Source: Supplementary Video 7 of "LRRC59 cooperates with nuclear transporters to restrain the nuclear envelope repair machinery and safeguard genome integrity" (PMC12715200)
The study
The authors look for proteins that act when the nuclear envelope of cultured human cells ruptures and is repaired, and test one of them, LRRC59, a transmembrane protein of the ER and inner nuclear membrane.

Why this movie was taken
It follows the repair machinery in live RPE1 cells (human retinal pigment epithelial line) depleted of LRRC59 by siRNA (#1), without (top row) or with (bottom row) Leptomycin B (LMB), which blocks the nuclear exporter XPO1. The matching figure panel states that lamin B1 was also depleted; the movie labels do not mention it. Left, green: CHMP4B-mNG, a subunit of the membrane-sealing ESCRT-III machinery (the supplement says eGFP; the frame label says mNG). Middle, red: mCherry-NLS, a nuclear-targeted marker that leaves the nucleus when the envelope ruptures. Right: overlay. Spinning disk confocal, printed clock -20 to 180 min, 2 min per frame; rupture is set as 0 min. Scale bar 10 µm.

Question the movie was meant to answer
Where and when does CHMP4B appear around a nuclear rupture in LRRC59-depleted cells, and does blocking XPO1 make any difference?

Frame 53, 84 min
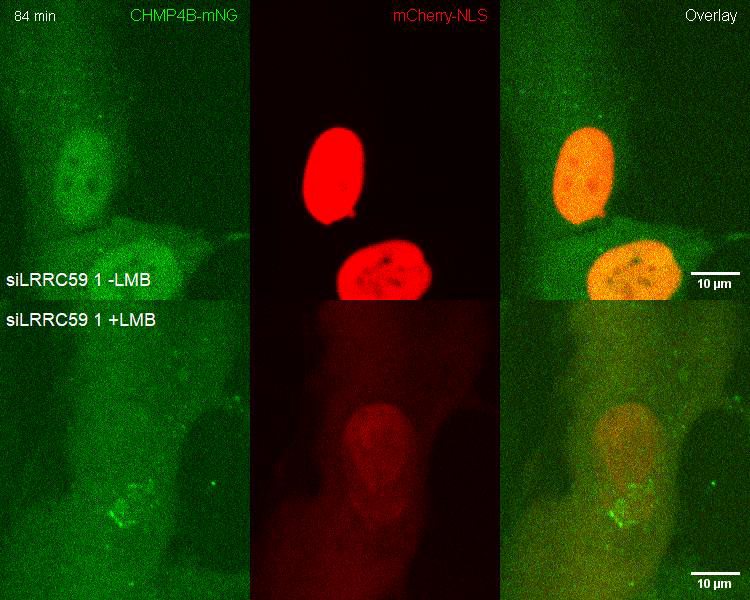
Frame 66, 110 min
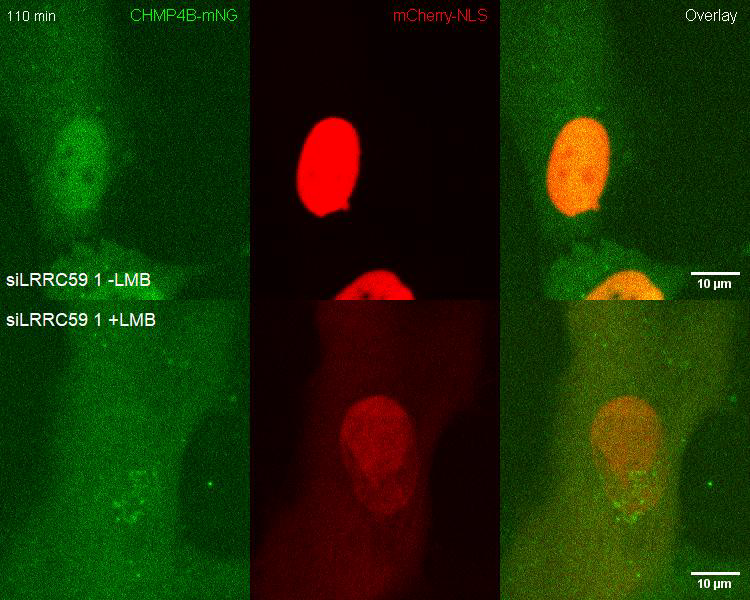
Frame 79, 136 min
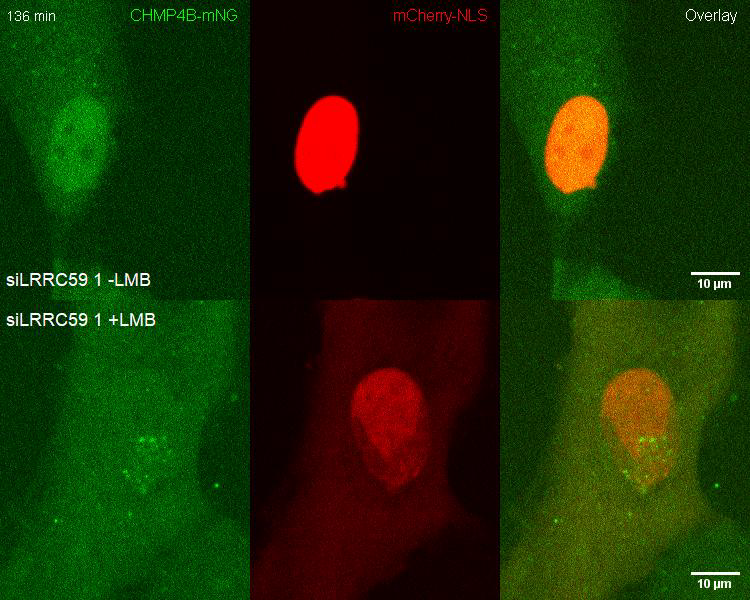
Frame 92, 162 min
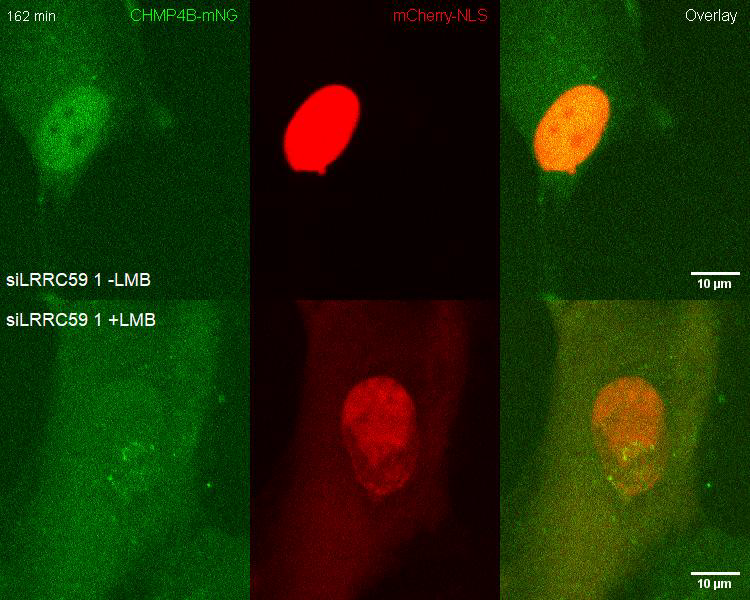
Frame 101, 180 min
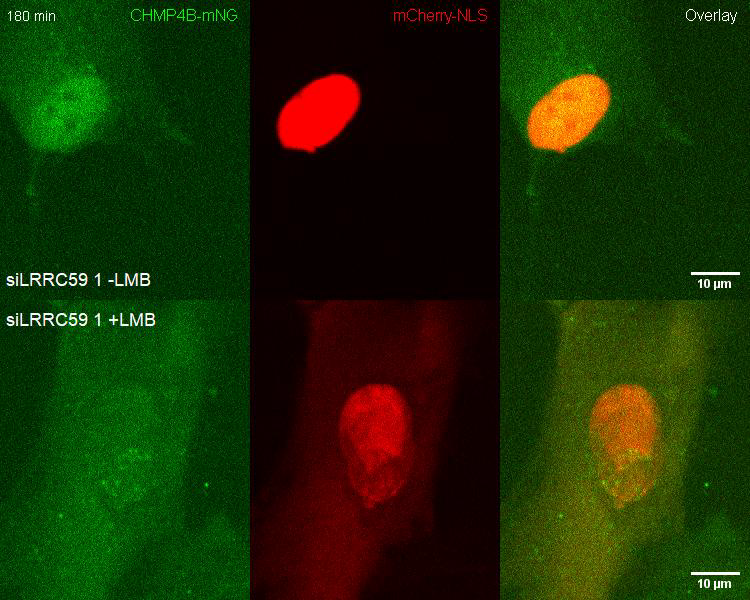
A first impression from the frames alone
The failed nucleus becomes divided in two, with CHMP4B along the boundary, while the body regains import contrast. Seen: from about 70 min the body is brighter in mCherry-NLS than the end that carries CHMP4B. The boundary sharpens to 180 min, and CHMP4B puncta come to lie mainly along it. The nuclear-to-cytoplasmic ratio in the body rises slowly over the same period, to about 4 at the end. Established: mCherry-NLS should diffuse freely within one continuous nucleus, so a lasting step implies a barrier, excluded volume or a large thickness difference. Inference: the cell may be restoring containment by building membrane across the nucleus behind the hole, giving up the damaged end instead of closing the original tear. A fold, tilt or thin end could look the same in one plane.

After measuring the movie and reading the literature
Ruptured nucleus splits into bright and dim zones
In one ruptured human nucleus, a slow wave of membrane-repair protein was followed by a zone holding about half as much extra imported marker as the rest, but both zones then refilled roughly in step, which gives no sign that the damaged end was walled off.

The tests that would settle the meaning, photobleaching across the border, z-stacks and a LEMD2 or membrane marker together with mCherry-NLS, do not exist here. What follows rests on one of one cell.

The observation holds. From about 70 min the LMB-treated, LRRC59-depleted nucleus has a bright body and a dim, formerly ruptured end. The body's nuclear-to-cytoplasmic ratio rises from 1.7 at 66 min to 3.7 at 178 min. Red is not clipped at the end of the movie, and the body's CHMP4B signal stays flat while its red signal about doubles, so focus or gain does not explain the rise. The step is absent in 4 of 4 ruptured nuclei without LMB (checks with the supplied sheets).

A completed wall with an abandoned end is not supported. The dim end also climbs, from about 1.4 to 2.1-2.4 times cytoplasm, and its share of the body's excess stays near 0.5 from 70 to 180 min while that excess more than triples. If a wall being completed drove recovery, the share should fall. This is not uniform: the right half is flat but the left half falls from 0.50 to about 0.40. A leaky border therefore remains possible.

The dim zone probably follows the repair wave. The CHMP4B front moves from depth 92 px at 30 min to 60 px at 176 min, and the end dims as it passes. But the coupling is loose: after 70 min the red step nearly stalls and trails the front by 5-12 px, and the two no longer correlate once trends are removed. Diffuse green is not reduced in the dim end, so bulk exclusion by membrane is not seen. An earlier transient refill near 20 min filled both ends almost equally, so the two-zone state arose afterwards.

In Video 6, LEMD2 forms a sharp-bordered spreading zone in 2 of 2 LMB cells, and endogenous LEMD2 does so in Supp. Fig. 6d. I infer, without co-imaging, that the dim end is such a zone. Yeast with hyperactive Chm7 makes a fenestrated intranuclear membrane network, a plausible structure.

The paper reports the LEMD2 spread and CHMP4B wave and cautions that mCherry re-entry may mean resumed transport and not resealing. Fig. 7b prints this cell's two-zone end state. The step, the near-constant share and the refill were not found described in what I read or searched; that, in one cell, is all that is left as new.

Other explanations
1. Partial diffusion barrier, with the end leaking outward (about 22%). For: lasting step; equal filling at 20 min but not after 70 min; left-half share falls. Against: overall share flat while the body recovers. Not testable without photobleaching.
2. Thinning, fold or tilt unrelated to repair membrane (about 16%). For: the end behaves like a half-and-half mix of nucleoplasm and cytoplasm; the red step is not locked to CHMP4B after 70 min. Against: the dimming starts with the front's passage; mottling. Not testable without z-stacks.
3. Sealed wall, damaged end abandoned (about 5%). Against: the end rises from about 1.4 to 2.1-2.4 times cytoplasm along with the body.
4. Retained mCherry bound to retracting chromatin (about 5%). For: V-shaped body; N/C never reaches 1. Against: body red about doubles with flat green. No DNA marker here.
5. Focus, bleaching, scaling or compression as the cause (about 2%). Against: checks.

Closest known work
PMC12715200 (source, opened): nearest. Same cell and same LEMD2/CHMP4B spread; left as new is only the mCherry-NLS behaviour: step, near-constant share, refill of both zones.
PMC6461442 (opened, matching passages): in yeast, hyperactive Chm7 associates with an intranuclear fenestrated network of inner-membrane cisternae by correlative tomography. Same pathway and a plausible structure; differs in organism, no rupture, no travelling border or refill in the passages read.
PMC8324300 (opened, matching passages): persistent LEM2 clusters after CHMP7 depletion in human cells with loss of compartmentalisation; differs in mitotic-exit origin.
PMC11883270 (search opening only, not opened): nuclear blebs have about half the DNA density of the body; herniations, not an ESCRT wave.
The authors' earlier micronuclear work (their ref. 18) did not appear in the search and was not read.

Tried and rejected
Whole-nucleus Otsu segmentation failed in frames 80-96; replaced by top-aligned profiles. CHMP4B front readings before 30 min were caught by stray puncta and are not used. The first comparison of step and front (median difference 1 px, r=0.59) looked tighter than it is: a fixed half-step test shows a 5-12 px gap after 70 min and no detrended correlation. Closed excluded volume alone rejected: end/body falls 0.82 to 0.65 while the share of excess over cytoplasm is nearly flat. Result depends somewhat on cytoplasm reference: late slope 0.55-0.62 from 126 min, early 0.42-0.55. Video 6 LEMD2 area used a fixed threshold and is descriptive only. Searches for a precedent found none matching.

